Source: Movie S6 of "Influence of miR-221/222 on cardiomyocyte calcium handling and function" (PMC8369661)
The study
The authors transfect HL-1 cells and neonatal mouse cardiomyocytes with mimics of the microRNAs miR-221 or miR-222, or a mimic control, and test what these do to calcium handling and beating, with and without the β-adrenergic agonist isoprenaline.

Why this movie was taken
It is the control recording, in Ringer buffer before isoprenaline is added, of a culture transfected with miR-222 mimic. The cells come from whole hearts of wildtype C57BL/6J mice at postnatal day 0-2 and were filmed after about 7-8 days in culture. Such cultures form clusters and also contain non-cardiomyocytes, including fibroblasts; these are not labelled here. Single-panel brightfield view, unstained, no fluorescent marker, recorded at 37°C without electrical pacing. The methods give 30 s per recording; the file has 318 frames, so about 0.1 s per frame if it covers the full recording. No clock or scale bar is visible in the first and last frames.

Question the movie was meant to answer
Do cells in this culture contract spontaneously without stimulation and, if so, where and how often?

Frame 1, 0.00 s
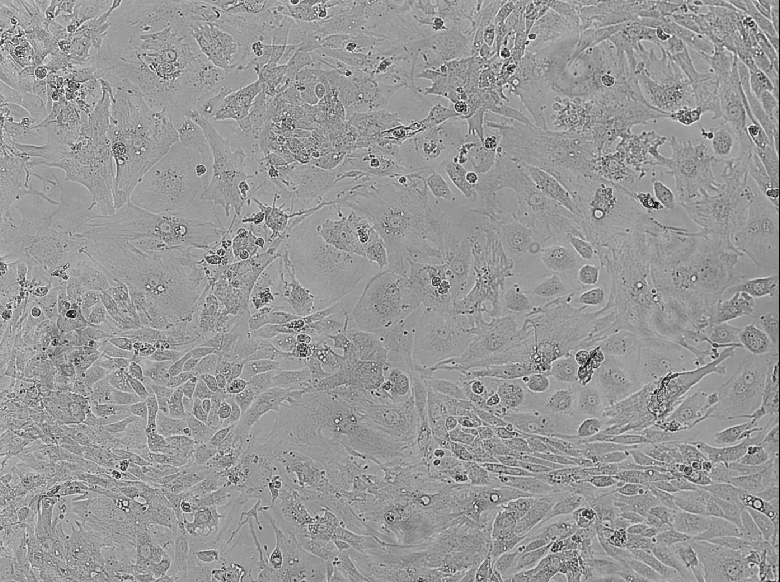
This is a mixed culture from newborn mouse hearts, in which cardiomyocytes share the dish with non-muscle cells. Large, spread cells, some pale and some granular, lie between compact polygonal cells that form a patch in the close-up and spindle-shaped cells that run in aligned bands. Shape does not say which are myocytes: after a week on a flat dish, neonatal myocytes can spread as broadly as fibroblasts, and epicardial or endothelial cells can form compact cobblestone patches. Without a marker or visible striations, only contraction will pick them out. Small, dark, rounded bodies on top are probably dying cells or debris.

Neonatal cardiomyocytes can pace themselves: the membrane depolarises slowly to threshold, L-type channels admit calcium, ryanodine receptors release more from the sarcoplasmic reticulum, and myofilaments shorten. SERCA and the sodium-calcium exchanger then clear the calcium and the cell relaxes. Gap junctions can pass the excitation on, so connected cells beat together, while passive neighbours may simply be tugged.

These cells received miR-222 mimic. In other work miR-221/222 target Cacna1c and lower L-type calcium current (PMC7058603), so pacing and contraction could both change. With no pacing and no isoprenaline yet, any beat must arise within the culture. A single frame cannot tell rest from contraction; repeated, reversible shortening would reveal beating.

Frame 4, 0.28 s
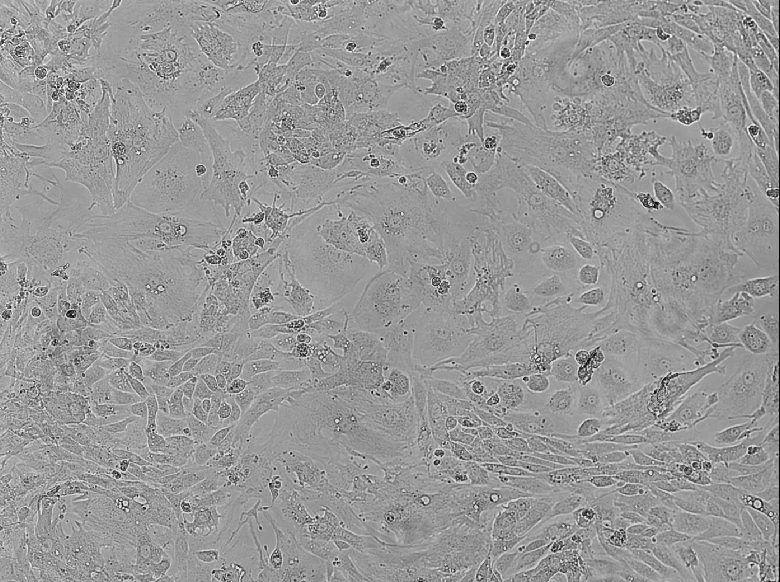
The culture shows no resolvable contraction in this first quarter-second. The broad, spread cells, the compact patches and the aligned bands all keep their outlines and spacing, and the rounded bodies lying on them, which a shortening cell would carry along, stay in place.

In other neonatal mouse cultures a twitch shortens cells within roughly 0.1-0.2 s, so a sizeable beat starting early in this interval should have shown as displacement. Any myocytes here are therefore probably between beats, with cytosolic calcium low and cross-bridges largely detached. Pacemaker-capable cells could still be depolarising slowly towards threshold, but brightfield shows neither voltage nor calcium.

Quiescent myocytes, a field with few myocytes, or shortening too slight to resolve would look the same. The stillness says nothing yet about miR-222, because the interval is shorter than the pause between beats in many such cultures.

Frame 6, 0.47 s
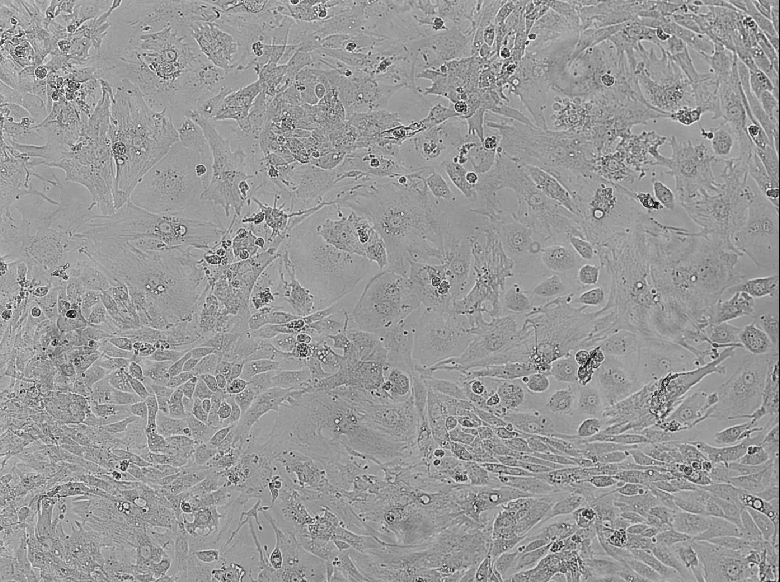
The culture beats. Many scattered cells shorten almost together, reaching peak contraction at about 0.47 s. The strongest is a broad, spread cell holding bright vesicles, below the compact patch: its vesicles shift by roughly a fifth of their cluster's width. It tugs the aligned cells above it and the rounded bodies on them. A large pointed cell near the field's edge, a spindle-shaped cell with a dark granular ridge and several granular spread cells far from each other move in the same frames.

These spread cells are therefore very probably cardiomyocytes, with calcium entry and sarcoplasmic release driving cross-bridge shortening. Near-simultaneous contraction so far apart suggests electrical spread through cells between them, since a mechanical tug would fade with distance and the ground between is still. A cluster at the field's edge, crowded with rounded bodies, shortens about a tenth of a second before most of the others, so it may be the pacemaker.

The compact polygonal patch does not move at all. Its cells are either not muscle or not excited. One beat gives no rate.

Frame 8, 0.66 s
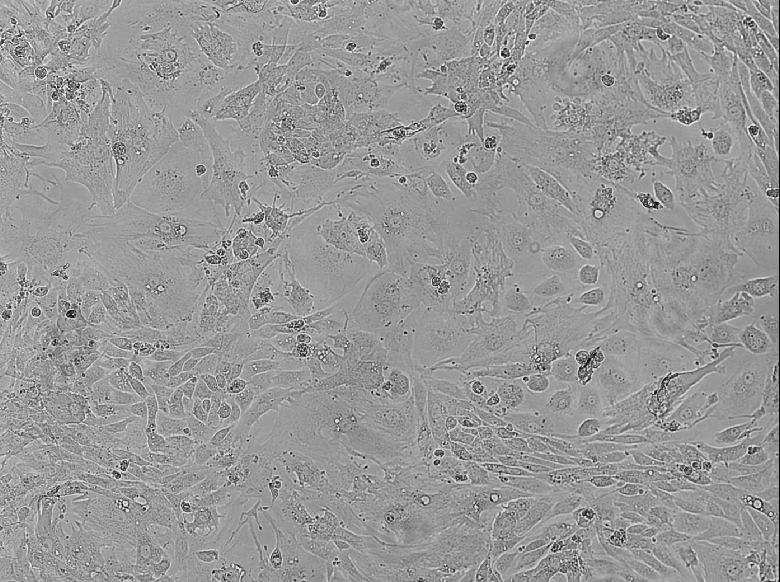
The culture relaxes from its first beat. By 0.57 s the contracted cells are already lengthening, and by 0.66 s most are back at or close to their resting positions, the vesicle-bearing cell and the ridged spindle cell keeping the last of their displacement. The whole twitch lasts about 0.2-0.3 s, as expected when SERCA and the sodium-calcium exchanger clear calcium quickly and the adhesions recoil elastically.

Two adjoining cells, a granular spindle and its broad neighbour, peak a little later, near 0.57 s. They could be excited late through a weak contact, or be running on a rhythm of their own; one beat cannot separate these.

The compact polygonal cells and the elongated cell between them stay fixed throughout, so the network's contraction neither excites them visibly nor pulls them. Complete recoil elsewhere argues against contracture at this beat.

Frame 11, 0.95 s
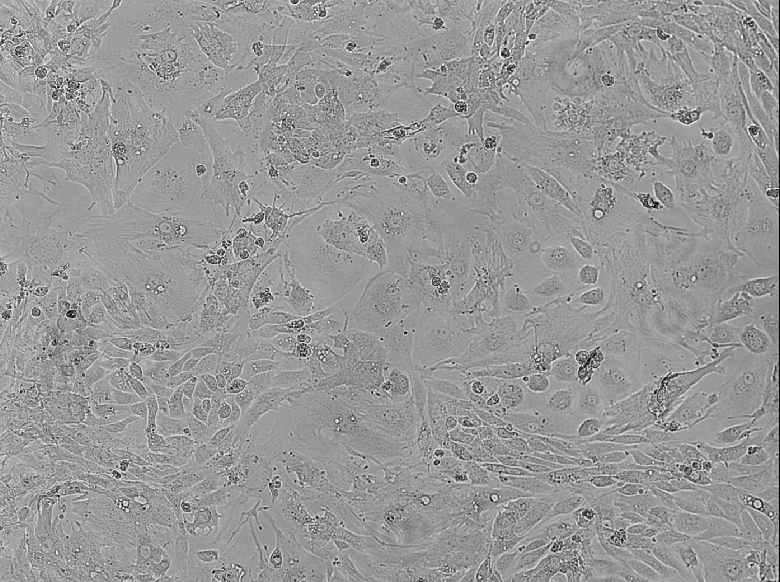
The main network rests while the cluster at the field's edge contracts again, peaking near 0.95 s, only about half a second after its first beat. The cell just below the cluster shortens with it, but the ridged spindle cell, the granular spread cells and the large pointed cell show no beat. The vesicle-bearing cell makes only a small movement.

The edge cluster can therefore fire alone and faster than the network. Probably this early impulse fails to spread because the network is still refractory, or because the few cells at the exit cannot supply enough current to bring a larger group to threshold. Source-sink balance of this kind is described for the sinoatrial node (PMC4244803). Brightfield shows movement only, so the block is inferred.

Elsewhere the relaxed cells keep their resting positions, with no residual shortening, and the compact patch is still.

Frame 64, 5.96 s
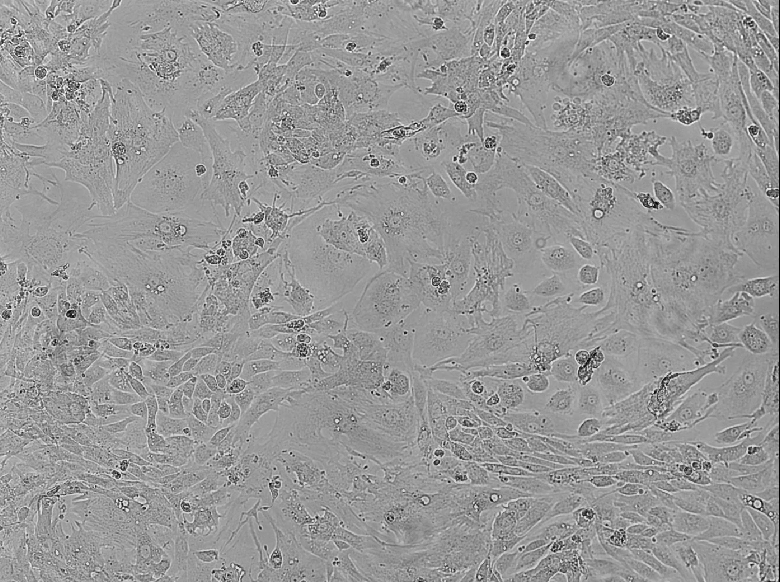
The network has settled into spontaneous but irregular beating, with five more contractions near 1.2, 2.0, 3.5, 4.4 and 5.4 s. Gaps run from about 0.8 to 1.4 s, roughly once per second. Each time the same scattered spread cells shorten and recoil, so by 5.96 s they are at rest between beats.

The edge cluster contracts seven times. It usually precedes the network by 0.1-0.2 s, but two of its beats, near 2.4 and 3.8 s, are not followed. The longest network gap follows the first of these. At 1.2 s the order reverses, and the cells far from the cluster move before it does. The cluster is therefore the usual leader rather than the only pacemaker. In other murine cultures the site of origin also switches often (PMC9541716).

The granular spindle and its broad neighbour beat together five times, partly on their own schedule. A star-shaped spread cell contracts once, near 3.6 s, and is otherwise quiet, so it is excitable but rarely driven. The compact patch stays still.

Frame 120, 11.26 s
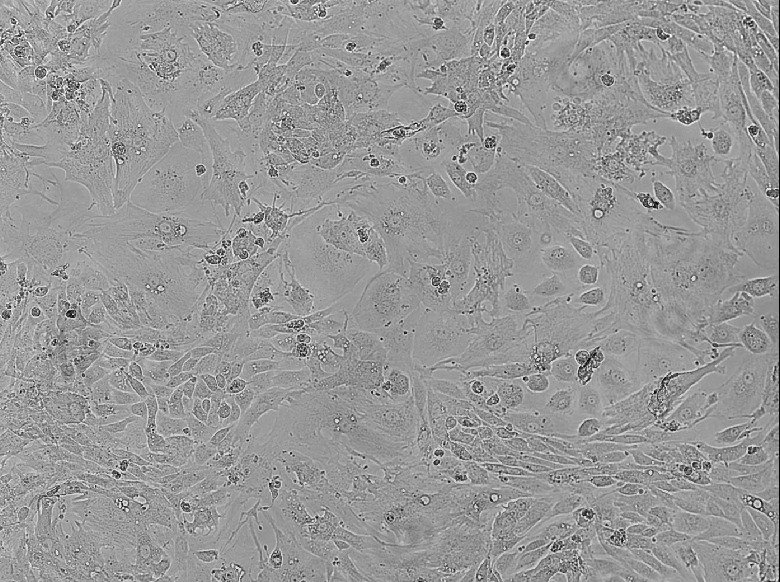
The network keeps beating, with six contractions near 6.3, 7.2, 8.0, 9.0, 9.6 and 10.5 s, at intervals of about 0.7-1.0 s. By 11.26 s its cells have relaxed fully again, with no sign of accumulating shortening.

The edge cluster contracts nine times in the same period, and some of its early beats, half a second after the last, still fail to reach the network promptly. After one such early beat near 9.4 s, the cells below the compact patch contract slightly late, near 9.6 s, and the cluster contracts again just after them. The impulse may have crossed slowly and returned, but an independent second discharge would look the same.

The granular spindle and its broad neighbour contract four times, often about 0.1 s after the network. This suggests a weak connection that sometimes conducts, with beats missed when it does not. The star-shaped cell contracts once, near 8.5 s, out of step with the network. The compact patch remains still, so contact with a beating neighbourhood does not move it.

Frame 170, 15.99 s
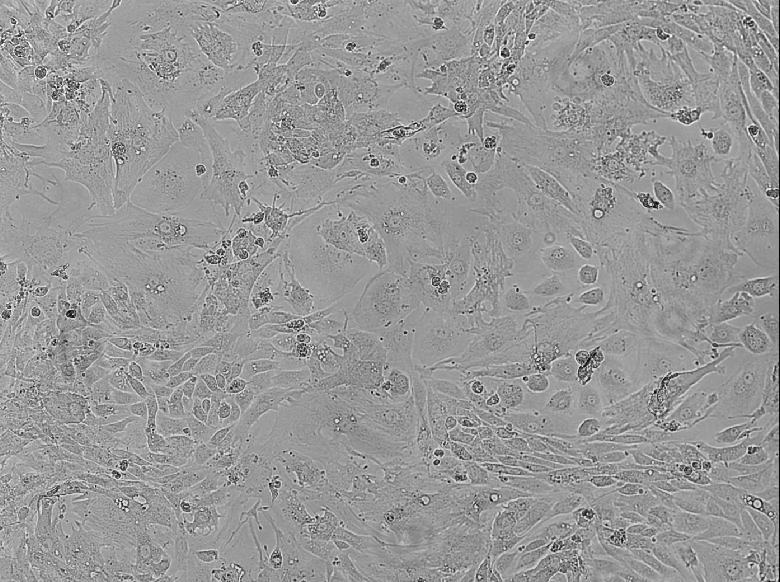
The edge cluster speeds away from the network. It contracts nine times, about every half second from 11.4 to 14.3 s, while the network manages four beats, near 11.6, 13.0, 13.9 and 15.4 s. Most of the cluster's extra beats are simply not followed. Two in a row fail after 11.6 s and leave the network silent for about 1.3 s.

The network probably cannot recover between impulses arriving so close together, or the link to it is weak; in either case the faster source gives a slower, dropped-beat output. Its longest gaps fall where the cluster fires fastest, which fits failed conduction better than a slowing pacemaker.

The granular spindle and its neighbour contract five times at close to one per second, several times when the network is silent, so they can pace themselves. The star-shaped cell contracts twice, at 14.5 and 15.2 s. The compact patch remains still. The same dish therefore holds several rhythms, which argues for patchy coupling between myocytes.

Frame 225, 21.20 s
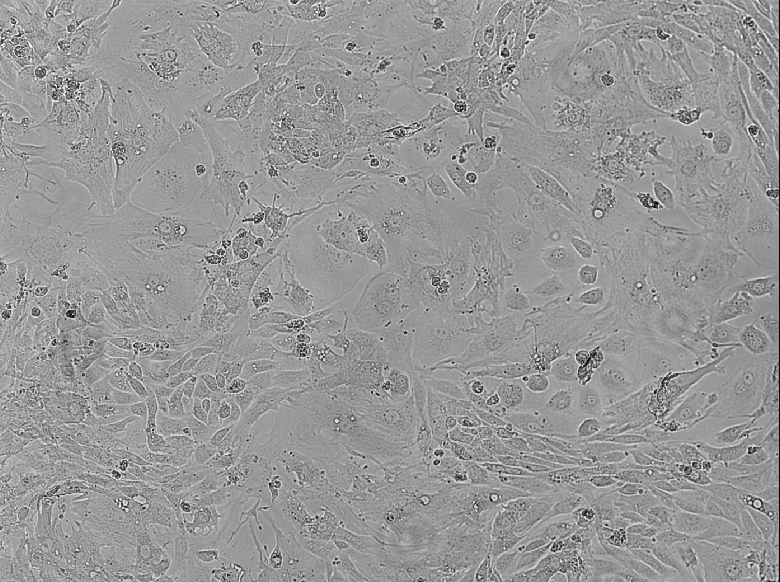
The network beats five times, near 16.3, 17.2, 18.1, 18.7 and 19.6 s, then falls silent for the rest of the interval. The edge cluster contracts seven times, ending with an early beat near 19.9 s that is not followed across the network, and then it stops too.

The shared stop supports the cluster as the network's usual driver: when it pauses, little else takes over. Rapid firing just before the pause could have suppressed its own pacemaking through sodium loading and pump current, but that is a guess. In other murine cultures, irregular intervals with occasional long pauses occur without any microRNA mimic (PMC9541716).

The granular spindle and its neighbour still contract near 20.1 s, after the network has stopped, confirming that they can pace themselves. The star-shaped cell, almost silent earlier, contracts four times between 16.3 and 19.0 s. During the silence the beating cells hold their relaxed outlines, so this is quiet diastole rather than contracture. The compact patch is unchanged.

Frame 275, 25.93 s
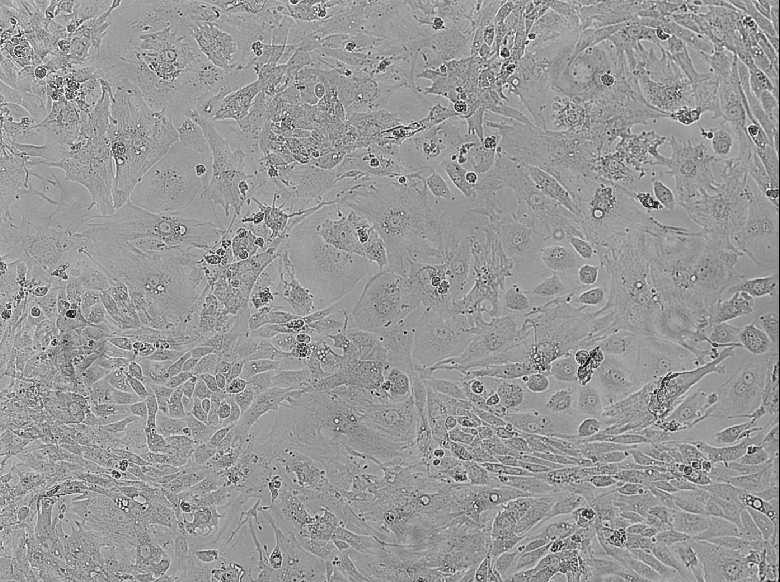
The network restarts after about 2.6 s of silence. The edge cluster contracts first, near 22.05 s, and the other cells follow at about 22.2 s, so recovery begins where most beats do. A further pause of about 1.8 s follows, then quicker beats near 24.0, 24.6 and 25.4 s.

The first movement of the interval belongs to the granular spindle and its neighbour, near 21.96 s, but they contracted earlier in the silence without starting the network, and they lie away from its earliest cells. They are more likely to be weakly connected bystanders than the source.

One early cluster beat, near 24.3 s, is not followed at once; the cells below the compact patch then lead the next network beat, and the cluster moves again with the last of them. The origin therefore shifts between sites, although the cluster usually leads. Contraction returns at a size similar to before the pause, so the cells kept their calcium stores and contractile machinery. The star-shaped cell and the compact patch stay still.

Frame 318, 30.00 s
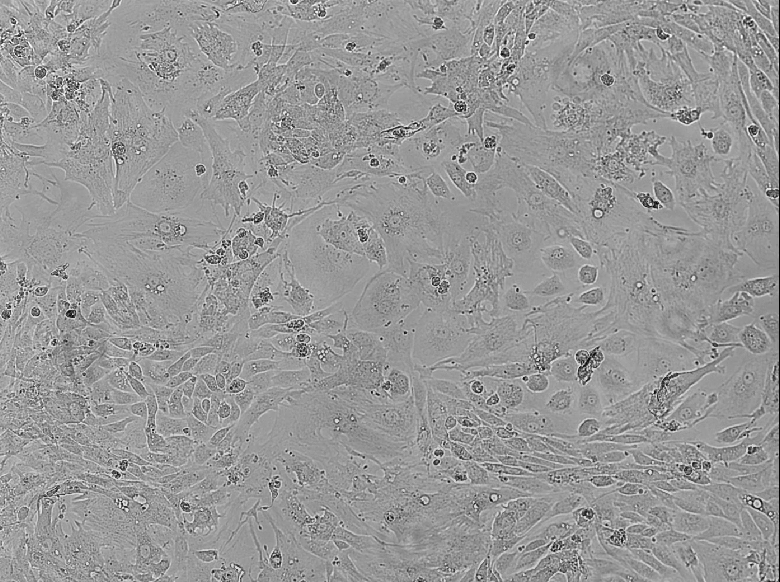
The culture is still beating as the recording ends. The network contracts near 26.2, 27.2, 28.0 and 29.7 s, each time just behind the edge cluster, which now fires only four times and loses no beats. At this slower pace every impulse from the cluster gets through, which supports the view that its early beats fail because the network has not recovered or because the link is weak.

The granular spindle and its neighbour contract three times, the last near 29.9 s, and the star-shaped cell stays quiet. In the final frame most of the network is recoiling from its last beat towards the same resting positions as before, so half a minute of beating leaves no visible contracture, rounding or detachment.

For the movie's question, cells contract spontaneously here: the network beats at about one per second with gaps from about 0.6 to 2.6 s, and the edge cluster faster. The compact patch never beats. No effect of miR-222 can be read from this culture alone.

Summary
Newborn heart cells in this dish beat without any stimulus from 0 to 30 s. A network of scattered, broad, granular cells shortens and recoils within about 0.2-0.3 s, 29 times in the recording. Calcium entry and sarcoplasmic release presumably drive each twitch, and SERCA and the sodium-calcium exchanger end it. A cluster at the field's edge contracts 43 times and usually moves about 0.1-0.2 s before the network, but about a dozen of its early beats are not promptly followed. Both fall silent together near 20 s and restart near 22 s, cluster first. Two adjoining cells beat 26 times, partly independently, and one star-shaped cell only eight times.

The compact polygonal patch does not move, and most of the spindle-shaped bundle hardly does. The vesicle-bearing spread cell below the patch pulls the aligned cells above it. Cells return to the same outlines after each beat, without visible contracture or detachment. Slow darkening beside the patch probably comes from out-of-focus material. Voltage and calcium are not reported.

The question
The movie answers it. Cells contract spontaneously, chiefly in the spread granular cells, including the vesicle-bearing cell below the compact patch, the spindle cell with a dark granular ridge, the large pointed cell near the edge cluster and several groups farther away. The network averages about 57 beats per minute, irregularly: the median interval is about 0.95 s, the range about 0.6-2.6 s. The edge cluster averages about 86 per minute. Clear supporting moments are 0.28 s (rest), 0.47 s (contraction) and 0.66 s (recoil), and the silence from 19.6 to 22.2 s. The companion recording of the same field with isoprenaline shows about 45 network beats in 30 s, so the cells respond to the β-adrenergic agonist. One mimic-control culture beats about 49 times in 30 s, more regularly, in three of four sampled areas; one culture each cannot show what miR-222 does.

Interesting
1. The edge cluster fires faster than the network, and some early beats do not spread. Refractoriness or too little current at the exit could explain this. Confidence is high for the beat mismatch and moderate for conduction block; map voltage or calcium at high frame rate between cluster and network.

2. The cells that beat are broad and granular, shapes easily mistaken for fibroblasts, while the compact cobblestone patch is still and could be epicardial or endothelial. Confidence is high for the movement and low for the patch's identity; stain for cardiac troponin T, WT1, PECAM1 and vimentin after filming.

3. Distant network cells contract nearly together although cells between them barely move, so non-beating cells may carry current as passive bridges. Thin or nearly isometric myocytes are an alternative. Confidence is low; stain connexin 43 and troponin, then uncouple gap junctions while filming.

